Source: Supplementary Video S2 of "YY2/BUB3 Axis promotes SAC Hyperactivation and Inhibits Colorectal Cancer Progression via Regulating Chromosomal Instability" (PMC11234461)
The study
The authors ask whether the transcription factor YY2 has a role in the spindle assembly checkpoint, mitosis and chromosomal instability in human colorectal cancer cells. They raise or remove YY2 in HCT116, a near-diploid line, and film the cells dividing.

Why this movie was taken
It shows HCT116 cells transfected to overexpress YY2; a separate movie shows control cells. Live nuclei were stained with Hoechst 33342 (DNA) 30 min before imaging. The signal appears green here, presumably a display colour; no other marker is described. Single panel, widefield fluorescence, 37 °C and 5% CO2, one image every 5 min. The printed clock runs from 00:00 to 02:10, read as hours:minutes. Playback is 200 ms per frame; some frames are repeats. No scale bar is visible in the frames shown.

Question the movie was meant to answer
How does mitosis proceed in cells with extra YY2, and how long does it take from nuclear envelope breakdown to anaphase onset?

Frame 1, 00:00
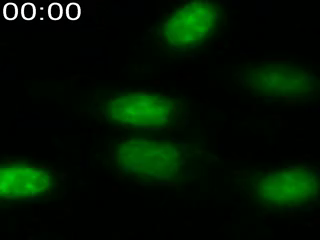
These HCT116 colorectal cancer cells, transfected to overexpress the transcription factor YY2, are seen only through their DNA: Hoechst sits in the minor groove of AT-rich DNA, so chromatin shows while envelope, spindle and kinetochores stay invisible. In a normal mitosis, Cdk1–cyclin B drives chromosome condensation and envelope breakdown, and microtubules then capture the kinetochores. Any unattached kinetochore catalyses assembly of the mitotic checkpoint complex, in which Mad2, BubR1 and Bub3 hold Cdc20 and so restrain the APC/C. Once all are attached, the APC/C destroys securin and cyclin B, separase cuts cohesin, and sister chromatids part. The interval from envelope breakdown to anaphase therefore reads out both how quickly chromosomes attach and how firmly the checkpoint holds; extra YY2 could lengthen or shorten it by acting on either.

At the start, none of the six nuclei in view has visibly broken down its envelope. Their chromatin fills smooth oval outlines, with no compact plate or separating masses. Most show brighter patches, probably heterochromatin of interphase. One of the two neighbouring central nuclei is dimmer and more evenly stained, without clear bright patches. That could come from focus, dye uptake or chromatin reorganising in late G2 or prophase, so this nucleus cannot be staged from one image. Envelope breakdown will have to be inferred from chromosome shape, to within about 5 min.

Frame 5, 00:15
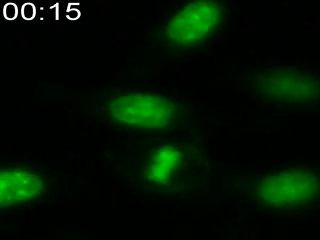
The dimmer, evenly stained central cell has entered mitosis and gathered its chromosomes into a metaphase-like plate within about 15 min. By 00:05 its smooth nuclear outline had collapsed into an irregular chromatin ring with a dark centre, so the envelope probably broke down between 00:00 and 00:05 and the cell was probably in late G2 or prophase at the start. A similar hollow arrangement appears at 00:05 in the control cells filmed for this study, so it is a normal early step, probably with chromosomes surrounding the forming spindle, though the gap could partly be former nucleolar space.

The chromosomes were clumped at 00:10 and form a compact, brighter bar at 00:15, as condensation and congression concentrate the DNA. Kinesins and kinetochore–microtubule attachments probably drive this. The bar is single, so anaphase has not begun; alignment alone cannot show that every kinetochore is attached or the checkpoint silenced. The two control cells form their plates by about 00:15–00:20, so congression here runs at an ordinary pace and extra YY2 has not visibly slowed or hastened it. The other five nuclei remain in interphase.

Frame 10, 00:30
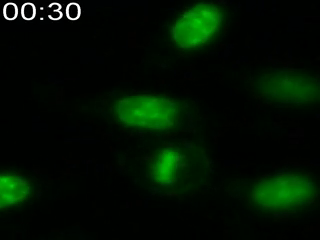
The mitotic cell is holding in metaphase. Its chromosomes stay in one plate from 00:15 to 00:30, so sister chromatids are still joined and separase has probably not yet cut their cohesin. The plate becomes slightly narrower, shorter and straighter, mostly by 00:20, which suggests the last chromosomes are settling at the spindle equator as sister kinetochores pull against each other. It also turns by roughly 5–15° between images, perhaps because cortical dynein tugs on astral microtubules, though a small change in focus could contribute.

About 25–30 min have passed since the inferred envelope breakdown, at least 15 of them with an aligned plate. Either a few kinetochores still signal to the checkpoint, or they are satisfied and the APC/C is still lowering securin and cyclin B; DNA staining cannot tell these apart. This wait is not abnormal: the control and wild-type HCT116 cells filmed for this study are also still in metaphase at this age.

The other nuclei remain in interphase. They shift in different directions, so their cells are probably moving rather than the stage.

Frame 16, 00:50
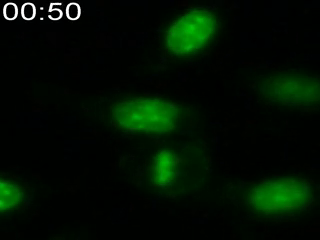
The mitotic cell is still held in metaphase, now 45–50 min after the inferred envelope breakdown and at least 35 min after its plate formed. The chromosomes stay in one compact bar that swings by up to nearly 20° between images, so the spindle keeps them under balanced pull while it rotates, and sister cohesion is intact. No condensed chromosome is seen off the plate. A faint, diffuse patch near one end of the cell carries only about 1% of the plate's signal and is probably cytoplasm, though a small unaligned chromosome could be lost in the widefield blur.

The cell is only now passing its controls: the control and wild-type cells filmed for this study enter anaphase about 35–45 and 40–50 min after breakdown. Because alignment came at the usual time, any delay lies between alignment and anaphase. Checkpoint complex may persist, from a few weakly attached or low-tension kinetochores or from stronger signalling, as expected if YY2 raises checkpoint components. Slow APC/C activation would look the same. Repeated short-wavelength light can also lengthen mitosis; in RPE1 cells it slows alignment too (PMC10620154), which is not seen here.

The other five nuclei remain in interphase.

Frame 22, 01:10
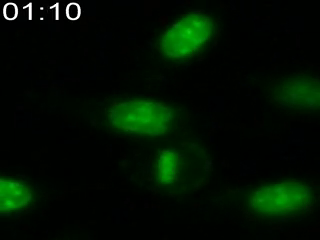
The mitotic cell still has not entered anaphase, now 65–70 min after the inferred envelope breakdown and about 55 min after it first aligned its chromosomes. That is clearly longer than the 35–50 min of the two control cells in this study. The chromosomes remain in one straight, compact plate near the middle of a faintly outlined, rounded cell. Cyclin B–Cdk1 therefore probably remains active enough to keep the chromosomes condensed and the cell round, with the APC/C restrained or only slowly engaged.

The hold looks stable. The plate neither splits nor scatters, so there is no visible sign of cohesion fatigue, in which spindle pulling separates sisters during a prolonged metaphase arrest (PMC3149067). Its Hoechst signal is about a third to a half below the 00:15 value while the interphase neighbours keep theirs; since it stays narrow, loss of focus or dye explains this better than the decondensation expected in mitotic slippage. Gross loss of attachment is also unlikely, though one or two weak kinetochores could keep producing checkpoint complex unseen. The growing delay fits a strengthened checkpoint under extra YY2, but light damage remains possible.

The other five nuclei stay in interphase, so only this cell informs mitotic timing.

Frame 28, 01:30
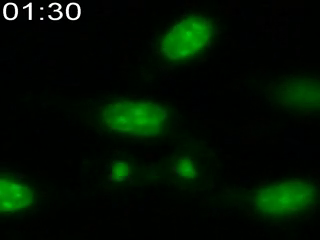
The mitotic cell has released its checkpoint and entered anaphase between 01:20 and 01:25, which puts envelope breakdown to anaphase onset at about 75–85 min, roughly 1.5–2 times the 35–50 min of the two control cells in this study. The plate swung by about 25° between 01:15 and 01:20 but was still single; by 01:25 two chromatin masses of similar size stood well apart. That abrupt, two-way split is expected when the APC/C destroys securin and separase cuts cohesin on all chromosomes almost at once. It argues against cohesion fatigue or slippage, so the long hold was probably a delay the cell could satisfy.

Most separation came within the first 5 min, then slowed as the masses moved about a quarter farther apart by 01:30, probably through spindle elongation. One mass trailed a faint tail toward the midzone at 01:25, perhaps long chromosome arms; it has gone by 01:30, with no clear bridge or lagging chromosome, though widefield blur could hide one. The faint cytoplasm now narrows between the masses, so a cleavage furrow is probably ingressing. The other five nuclei remain in interphase.

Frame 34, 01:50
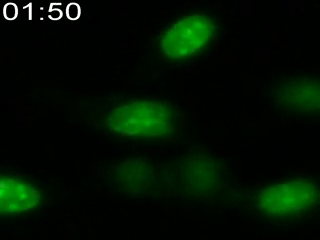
The dividing cell is probably in telophase, with its two chromatin sets leaving the condensed state as daughter nuclei form. With cyclin B destroyed, phosphatases reverse Cdk1's phosphorylation, and membrane and lamins can reassemble around the chromosomes. By 01:35 both compact masses had become dimmer and diffuse, and by 01:50 they are broad, rounded patches, as expected if the DNA is spreading through a larger volume. Neighbouring nuclei stay sharp, so the daughters have probably also shifted out of the focal plane; blur and decondensation cannot be separated here, and a micronucleus or thin bridge could be missed.

The masses drew about a quarter closer by 01:35–01:40, then regained their 01:30 spacing by 01:50. Spindle disassembly or tilting of the daughter pair could bring them together, and respreading daughters could then move apart. Two separate masses persist, with no sign of re-fusion, but faint haze between them leaves abscission unresolved. The other five nuclei remain in interphase.

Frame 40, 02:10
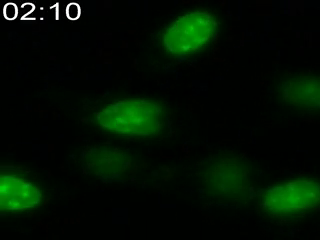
The two daughter cells are moving apart, probably by spreading and crawling in opposite directions as they re-adhere after mitotic rounding. The distance between their nuclei grows steadily, to about 1.8 times the 01:50 value by 02:10. This supports respreading over tilting of the pair. Spindle elongation is an unlikely cause so late, 45–50 min after anaphase onset. The daughter nucleus nearer the undivided central neighbour flattens into an oval stretched roughly along the direction of travel, as a nucleus in a spreading cell would; its sister stays rounder. Both keep blurred edges, so the movie cannot show whether envelopes have re-formed, and focus still limits any judgement of decondensation or micronuclei. A faint, diffuse patch stays about midway between them, probably cytoplasm around the intercellular bridge, though trapped DNA cannot be excluded. Abscission often takes an hour or more in human cells, so a thin bridge may remain.

This one cell therefore spent about 75–85 min from envelope breakdown to anaphase, mostly after alignment, then made two similar-sized chromatin masses. The control and wild-type cells filmed for this study took about 35–50 min. That fits a strengthened but satisfiable checkpoint under extra YY2, but single cells filmed at different magnifications cannot settle the cause. The other five nuclei never entered mitosis.

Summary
In a human cell, Cdk1–cyclin B condenses the chromosomes and breaks down the nuclear envelope, and microtubules then capture the kinetochores. Unattached kinetochores generate a checkpoint complex that restrains the APC/C until attachment is complete. Only then are securin and cyclin B destroyed and sister chromatids freed.

One of the six HCT116 cells divided. Its chromatin lost its smooth nuclear outline between 00:00 and 00:05, and its chromosomes reached a plate by 00:15. The cell held that plate, slightly narrower by 00:30 and swinging by up to about 25° between images, until 01:20 without visible scattering or decondensation. The sister chromatids had separated into two masses of similar size by 01:25. The masses moved about a quarter farther apart by 01:30, then became dim and diffuse by 01:50, as expected for re-forming daughter nuclei, although defocus contributes. The daughters moved well apart by 02:10, probably as they respread. The other five cells showed no mitotic chromatin. With a cycle of most of a day and a 130 min movie, that is unsurprising.

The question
Partly answered. The one dividing cell completed a bipolar mitosis, taking about 75–85 min from inferred envelope breakdown (00:00–00:05) to anaphase onset (01:20–01:25). At least 65 min of this followed plate formation, as the single plate at 00:15, 00:30, 01:10 and 01:20 shows; 01:25 and 01:30 show separation. The control and wild-type cells in the companion movies took about 35–45 and 40–50 min, assuming breakdown by 00:05, after aligning at about the same time. The longer mitosis fits a strengthened but satisfiable checkpoint. The movie cannot show that YY2 caused the delay: there is one cell per condition, filmed at different magnifications, with no checkpoint marker, and phototoxicity is possible. Blur also prevents it from excluding small segregation errors.

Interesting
The delay lies almost entirely after alignment. Persistent checkpoint signalling or slow APC/C activation could explain it. In companion movies, filmed every 10 min, one YY2-overexpressing cell given the Mps1 inhibitor reversine separated its chromosomes between 00:40 and 00:50, and one depleted of BUB3 between 00:30 and 00:40. Both fit a checkpoint-dependent delay. I am confident of the timing, but not of the cause. Imaging Mad2 at kinetochores with tagged cyclin B1, and adding reversine during the hold itself, would be sharper tests. Controls need the same light dose.

The division axis ends within about 10° of the former long axis of the nucleus, although the plate swings to either side of it during the hold. Retraction fibres may preserve the interphase cell's orientation and guide astral microtubules through LGN–NuMA, as in HeLa cells (PMC4910015). I am fairly sure of the final alignment, but it is one cell. Micropatterned adhesion and LGN depletion would test this.

The neighbouring central nucleus wanders back and forth, then moves about a sixth of its length away from its indented end between 02:00 and 02:10, by which time its other end tapers. The nearer daughter nucleus moves the same way then. Migration, or pressure from the cytoskeleton or the dividing neighbour, could deform it. I am moderately sure of the shape, but only guessing the cause. Lamin, actin and centrosome labels would help, as would blocking myosin II.

